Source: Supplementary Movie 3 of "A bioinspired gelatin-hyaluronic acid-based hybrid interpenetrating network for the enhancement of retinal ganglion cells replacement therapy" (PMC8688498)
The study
The authors make injectable hydrogels from gelatin-hydroxyphenyl propionic acid (Gtn-HPA) and hyaluronic acid-tyramine (HA-Tyr), crosslinked by horseradish peroxidase and hydrogen peroxide, and test them as carriers for human retinal ganglion cells injected into the rat vitreous.

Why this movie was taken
It belongs to the passive microrheology assay, used because gelation was too fast for ordinary rheology. There are no cells: the round objects are PLGA microbeads (nominally 10-20 µm) mixed into the polymer. After enzyme and peroxide were added, 200 µl was pipetted quickly onto a slide and filmed by light microscopy for about 4 min (tracking is elsewhere given as 6 min). Single panel. Some discs are overlaid in solid red; the paper does not explain this, but it probably marks beads chosen for tracking. The three movies probably follow the text order Gtn-HPA, IPN75, IPN50, making this IPN50 (50% of each polymer), but the caption does not say. Scale bar 50 µm; no clock, frame interval not given.

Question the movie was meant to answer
How do the beads move over time after the crosslinking reagents are added, and what does this say about the state of the material around them?

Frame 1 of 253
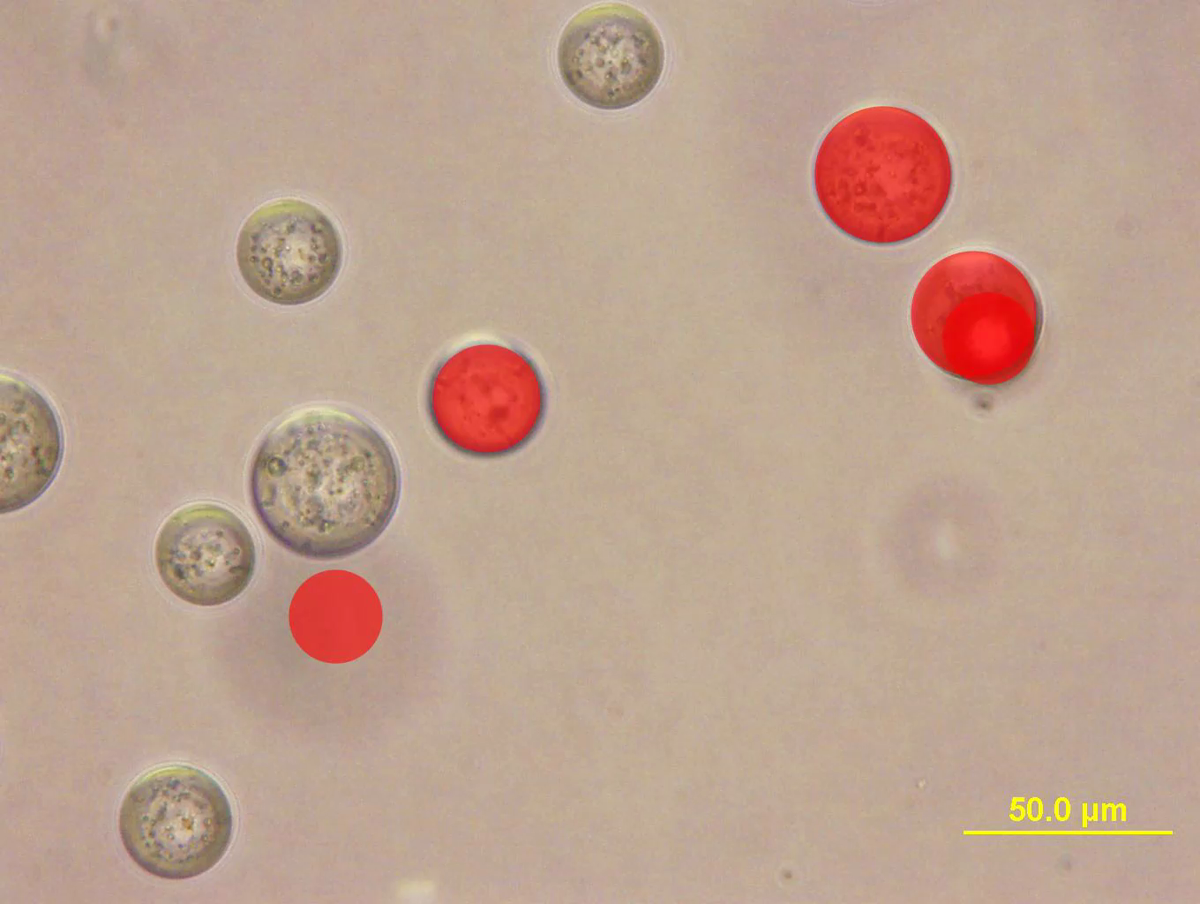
The system is a gelatin and hyaluronic acid network being built around plastic beads, with no cells present. Gelatin carries hydroxyphenyl propionic acid and hyaluronic acid carries tyramine, so both chains bear phenol groups. Horseradish peroxidase uses hydrogen peroxide to oxidise these to radicals, which couple and join the chains. If this is IPN50, as seems probable, the two polymers are present equally.

The PLGA beads report on the material: in liquid they can drift, sink or jitter, whereas a network that spans the sample should hold them. At this scale many beads measure about 25-35 µm, above the nominal size, so thermal motion should be small even in water, and large displacements would mostly reflect flow from pipetting or settling.

The beads are now dispersed through the depth of the mixture, since some are sharp while others appear only as blurred shadows. Most are separate, although a few lie close together. The marked discs probably identify tracked beads; one lies over a blurred shadow, and two overlap, perhaps because beads sit at different heights. The reagents have already been added, but a single frame cannot show whether the polymer is still liquid or has already gelled. The movement that follows must decide that.

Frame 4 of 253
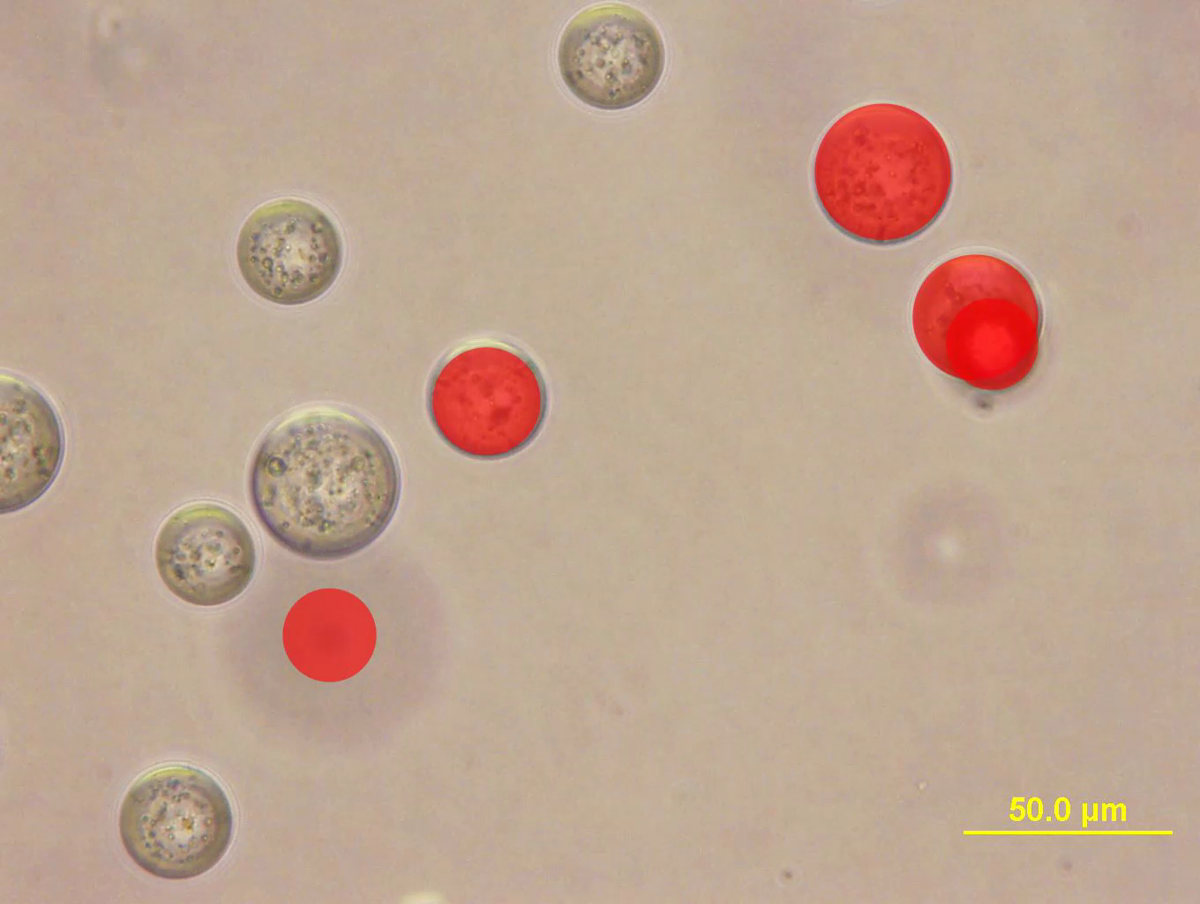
The material is not moving as one body. The sharply focused beads keep their places and spacing to well within a micrometre, while several out-of-focus beads appear to slip about 1-2 µm in a shared direction, including the faint ringed one and perhaps the broad shadow. A common direction suggests weak residual flow from pipetting, which would mean part of the mixture can still yield; Brownian motion of beads this large would be smaller and random.

The still beads do not yet prove gelation. They may be caught in a crosslinked network, but they could equally have settled on the glass, where flow is slowest. If the frames span the four minutes evenly, only about three seconds have passed, too short to separate these.

The marker over the broad shadow jumps 4-5 µm in one step, more than the shadow itself, so most of that is probably the tracker re-centring on a blurred bead and would overstate its mobility.

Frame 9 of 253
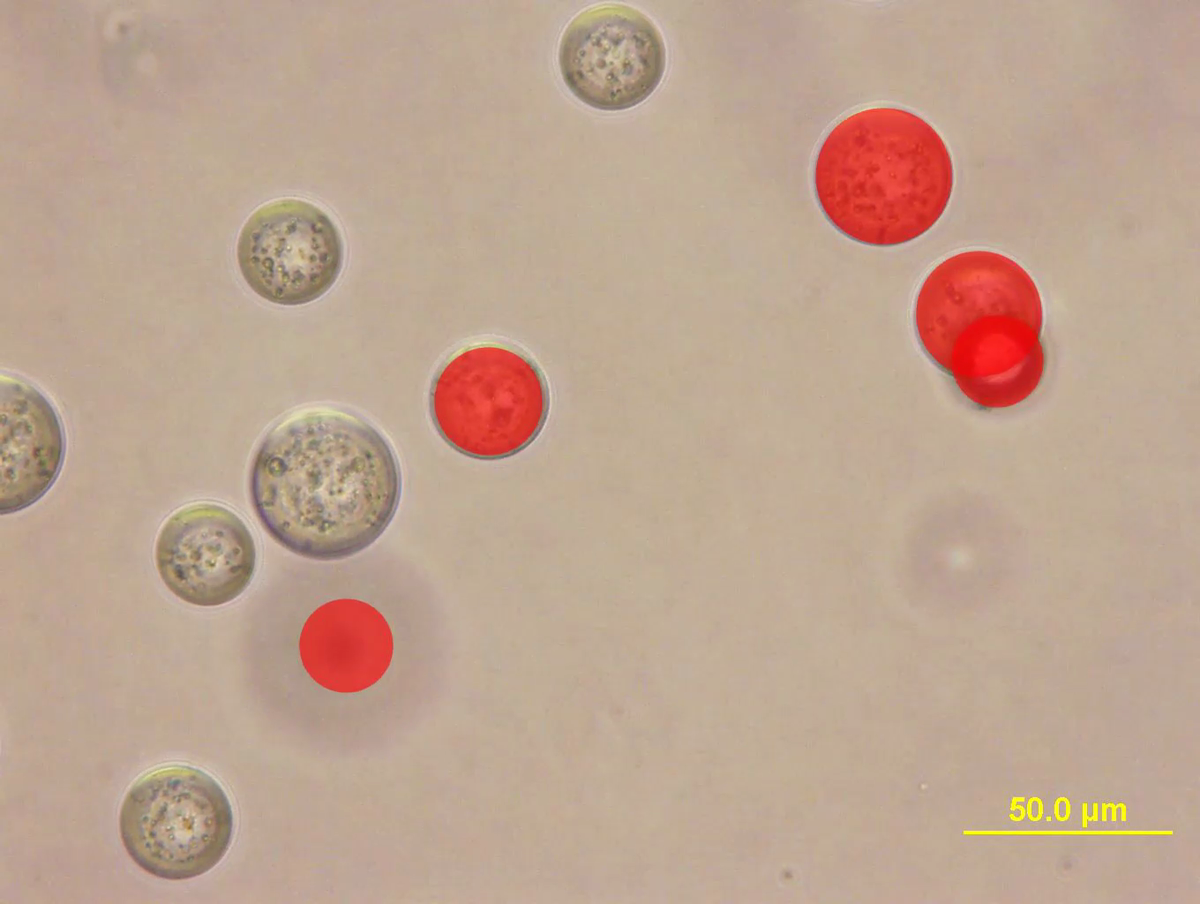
At least part of the mixture is still able to flow: layers at different depths are sliding past one another, which a single network gripping every bead would not allow. The defocused beads keep travelling the same way, and the faint ringed one covers about 3-4 µm, at least as fast as before. The unmarked, focused beads shift by about 0.3 µm or less.

Between these extremes, the focused marked bead beside the largest bead creeps roughly 1 µm in the drift direction. It is therefore not firmly held, which qualifies my earlier statement that the focused beads stay put. Such graded movement fits shear in an ungelled liquid above beads resting near the glass, although a partly gelled layer sliding as a whole remains possible. The broad shadow also tightens slightly, so that bead may be settling toward focus.

The overlapping pair's markers separate more than the beads do, so that is mostly re-fitting. Crosslinking may be under way, but no arrest is visible yet.

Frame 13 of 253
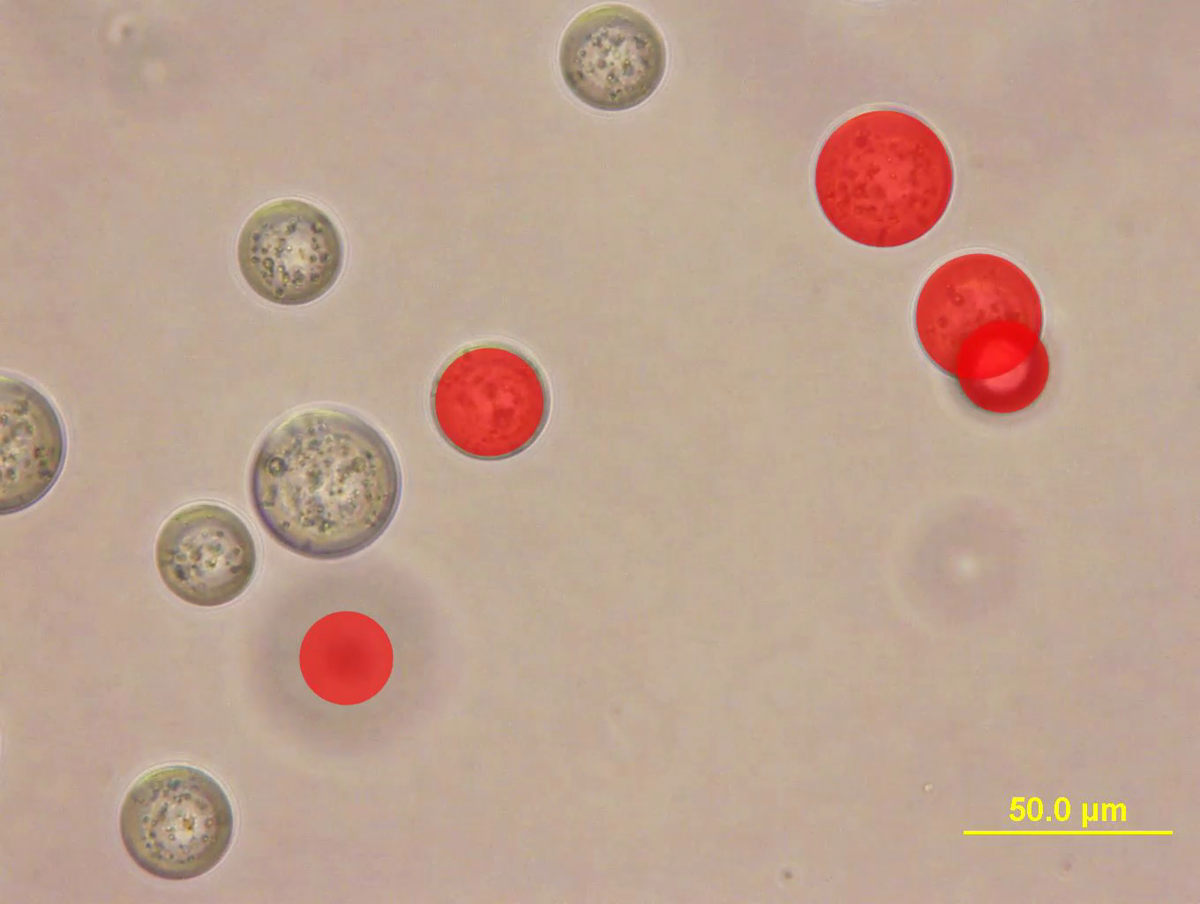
The mixture around the defocused beads is still flowing, so crosslinking has not yet built a network that holds the whole depth together. The faint ringed bead travels another 2.5 µm or so along the same heading, and the blurred bodies at the upper left move about 2 µm the same way. Their pace per frame is close to before, so there is no clear slowing.

The overlapping pair adds local evidence: the smaller bead's own outline slides about 1.5 µm outward, while its larger partner shifts roughly 0.5 µm. Here the beads really do separate, unlike the earlier re-fitting. They may sit at different heights in a shearing material, or the smaller bead may be rolling down off the larger one. Either way the material around them yields.

The marked bead beside the largest one now creeps only about 0.3 µm. That could be early stiffening or drag near the glass, but the change is too small to decide. The tracker over the broad shadow moves in uneven steps, so it remains a poor measure of that bead's mobility.

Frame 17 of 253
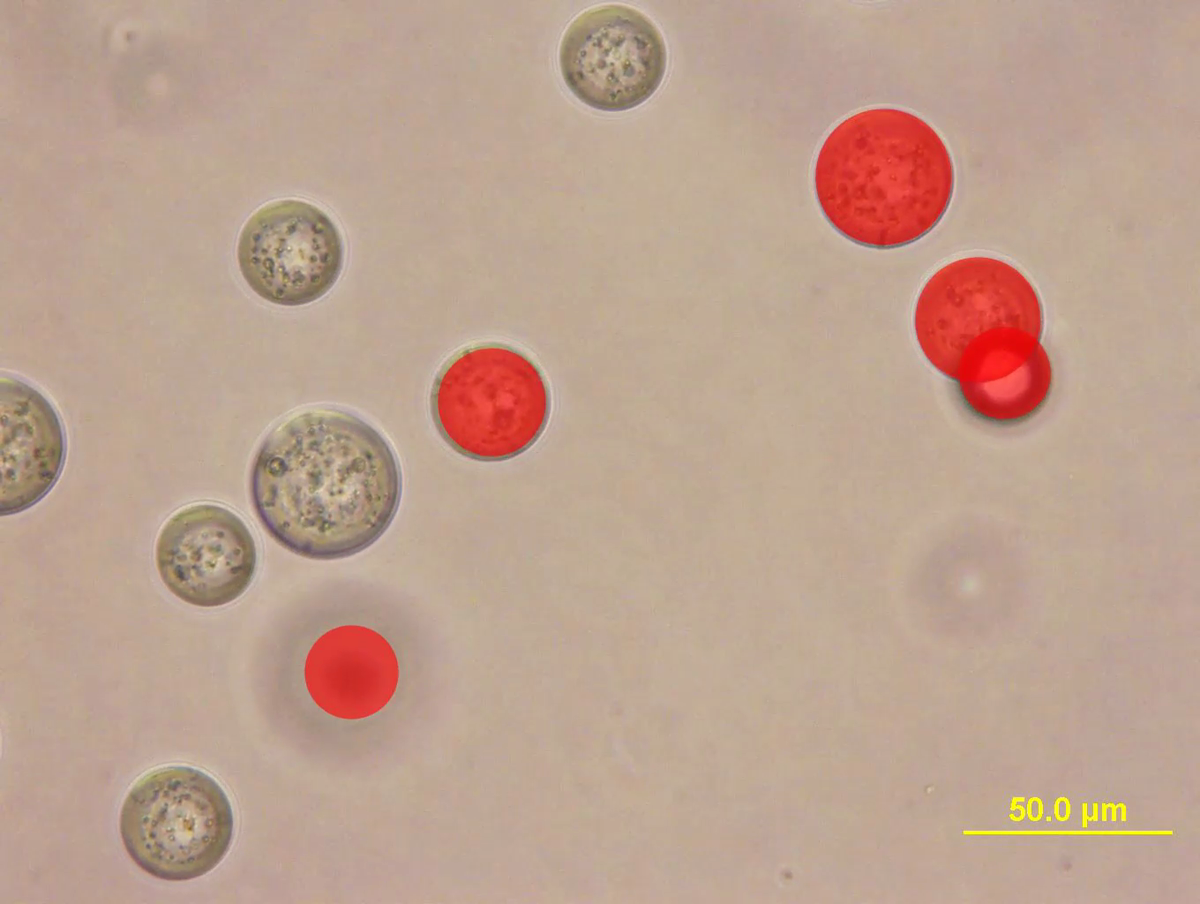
The material above the focused beads is still yielding, and its flow has both quickened and turned. The faint ringed bead travels about 4.5 µm, against roughly 2.5 µm in the preceding equal interval, while the blurred bodies at the upper left move about 3 µm. The heading of all of them swings together by some 35-45° from their first drift, so the layers at different heights share one change in flow.

A network tightening around these beads should slow them instead. The pickup and turn also weaken my reading of leftover pipetting flow, which should decay along its own line. Spreading, evaporation or a disturbance of the drop could keep driving it, but that is a guess.

The smaller bead of the overlapping pair slides about 2-3 µm and its partner roughly 1 µm, whereas the unmarked focused beads stay almost still. The marked bead beside the largest one creeps only about 0.3 µm, so with faster flow elsewhere, drag near the glass or local gelation both remain possible.

The broad shadow drifts about 3 µm and looks slightly darker, consistent with settling toward focus; its marker catches up mostly in one final jump.

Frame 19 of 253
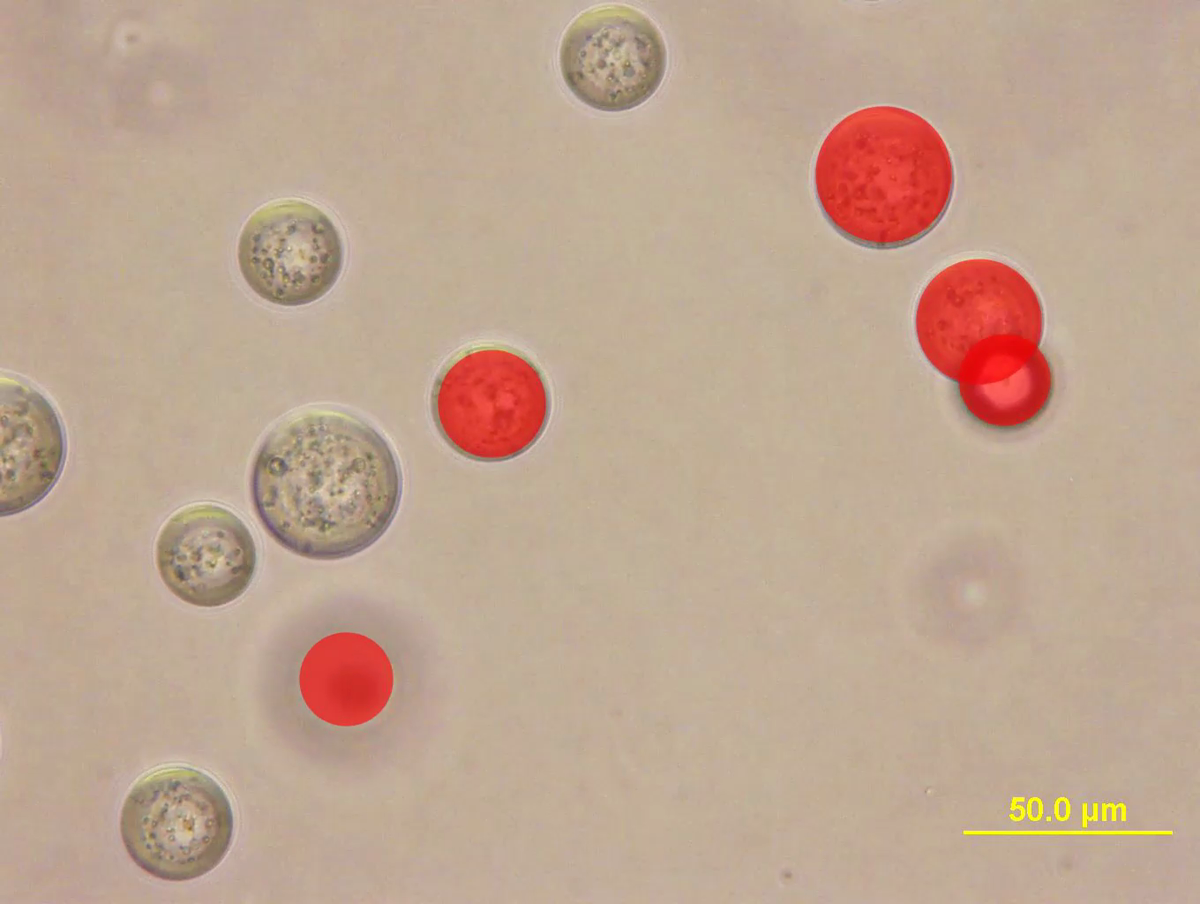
The upper mixture is still sheared by flow at about the quicker pace noted earlier, so crosslinking has not visibly arrested it. The faint ringed bead covers about 2-2.5 µm in half the previous interval, roughly the same rate per frame, and the blurred bodies at the upper left travel about 2 µm the same way.

The overlapping pair keeps separating: the smaller bead's outline slides a further 1-1.5 µm while its partner shifts about 0.3-0.5 µm. The material around them therefore still yields over a short distance, probably between different heights. The unmarked focused beads and the marked bead beside the largest one barely move, which fits drag near the glass or local gelation equally well.

The broad shadow contracts slightly and its dark core drifts about 1 µm with the flow, consistent with slow settling toward focus. Its marker jumps partly sideways, and the largest marked bead's marker shifts upstream over an unmoved outline, so both are tracking errors rather than recoil in an elastic network.

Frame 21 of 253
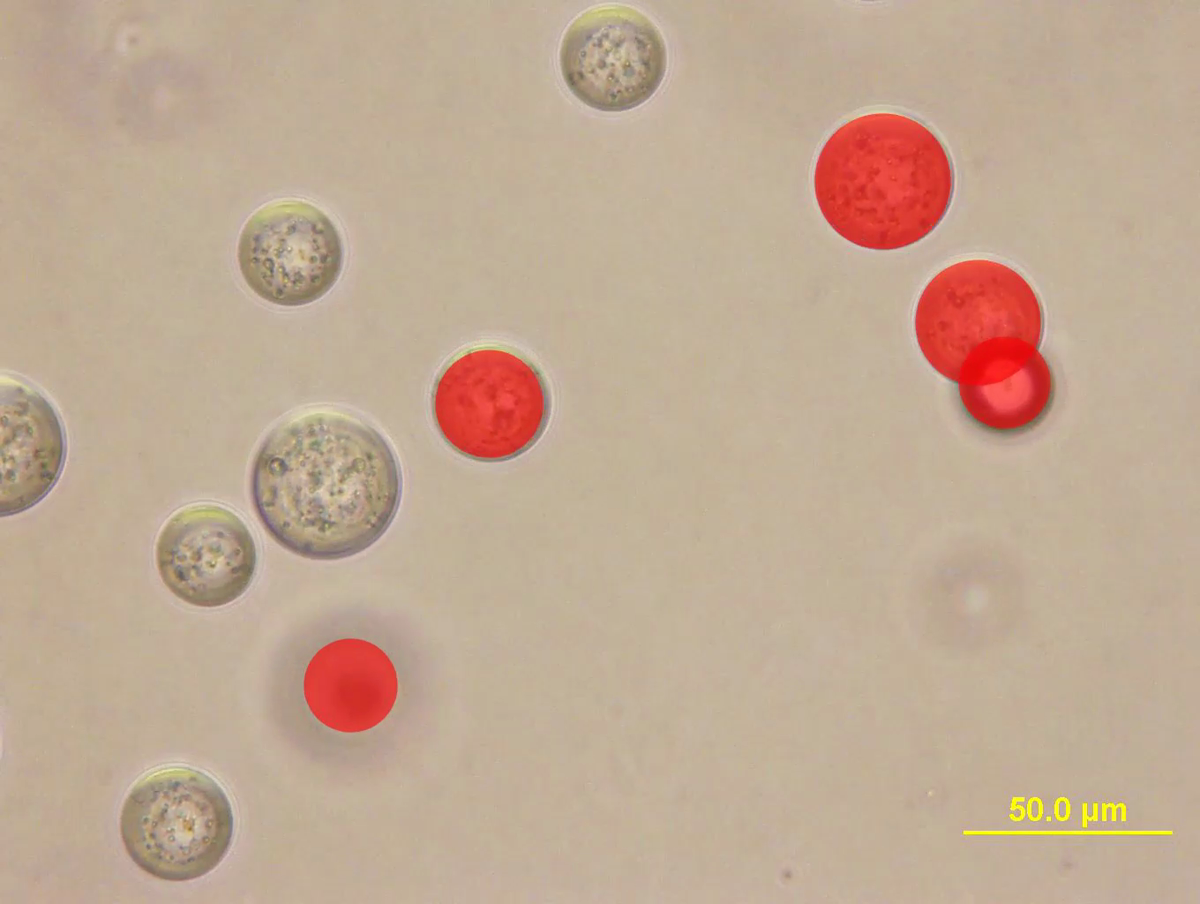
The upper mixture is still yielding, so crosslinking has not yet joined the full depth into one elastic network, but the surge of flow has passed. The faint ringed bead drifts about 1.5 µm further and the blurred bodies at the upper left about 1-1.5 µm, on the same heading as in the last two intervals. The ringed bead's pace drops to about two-thirds of that between frames 13 and 19.

The smaller bead of the overlapping pair slides roughly another 0.5 µm while its partner shifts about 0.3 µm, so they barely separate here. The unmarked focused beads stay put, which still cannot separate gelation from drag near the glass.

About two-thirds of the ringed bead's motion falls in the final step, so pace per frame is uneven. The quickening seen at frame 17 nevertheless lasted six steps and included the separate bodies at the upper left, so it was probably a real, short-lived rise in flow. Its decline needs no stiffening.

The largest marked bead's marker returns toward its unmoved outline, supporting my reading that its upstream shift was tracking error rather than elastic recoil.

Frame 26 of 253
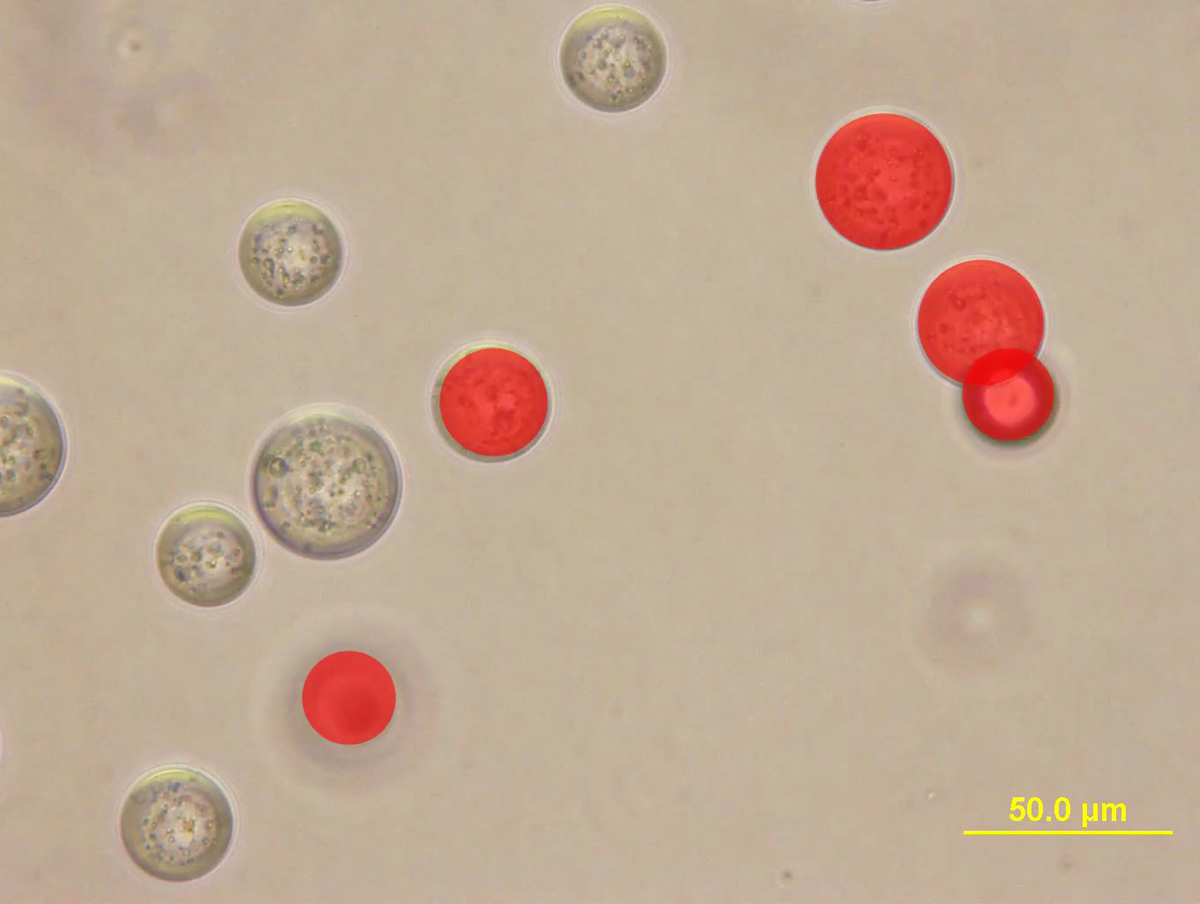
The mixture above the focused beads is still flowing at an almost unchanged pace, so crosslinking has not yet arrested it. The faint ringed bead travels about 4 µm over five frames, close to its earlier average and in fairly even steps. The smaller bead of the overlapping pair slides about 3 µm while its partner shifts about 0.5 µm, so this pair is still coming apart.

The broad shadow moves about 3 µm with the flow and tightens, which supports settling toward focus. If frames span four minutes evenly, about 25 seconds have passed. Solid PLGA beads this large should sink through water in a few seconds, so beads still at other heights suggest a liquid much more viscous than water, from the dissolved polymer or early chain coupling. Porous beads would weaken that inference.

The focused beads hardly move. The marker on the one beside the largest bead shifts about 1 µm, but its outline does not, so this is tracking error.

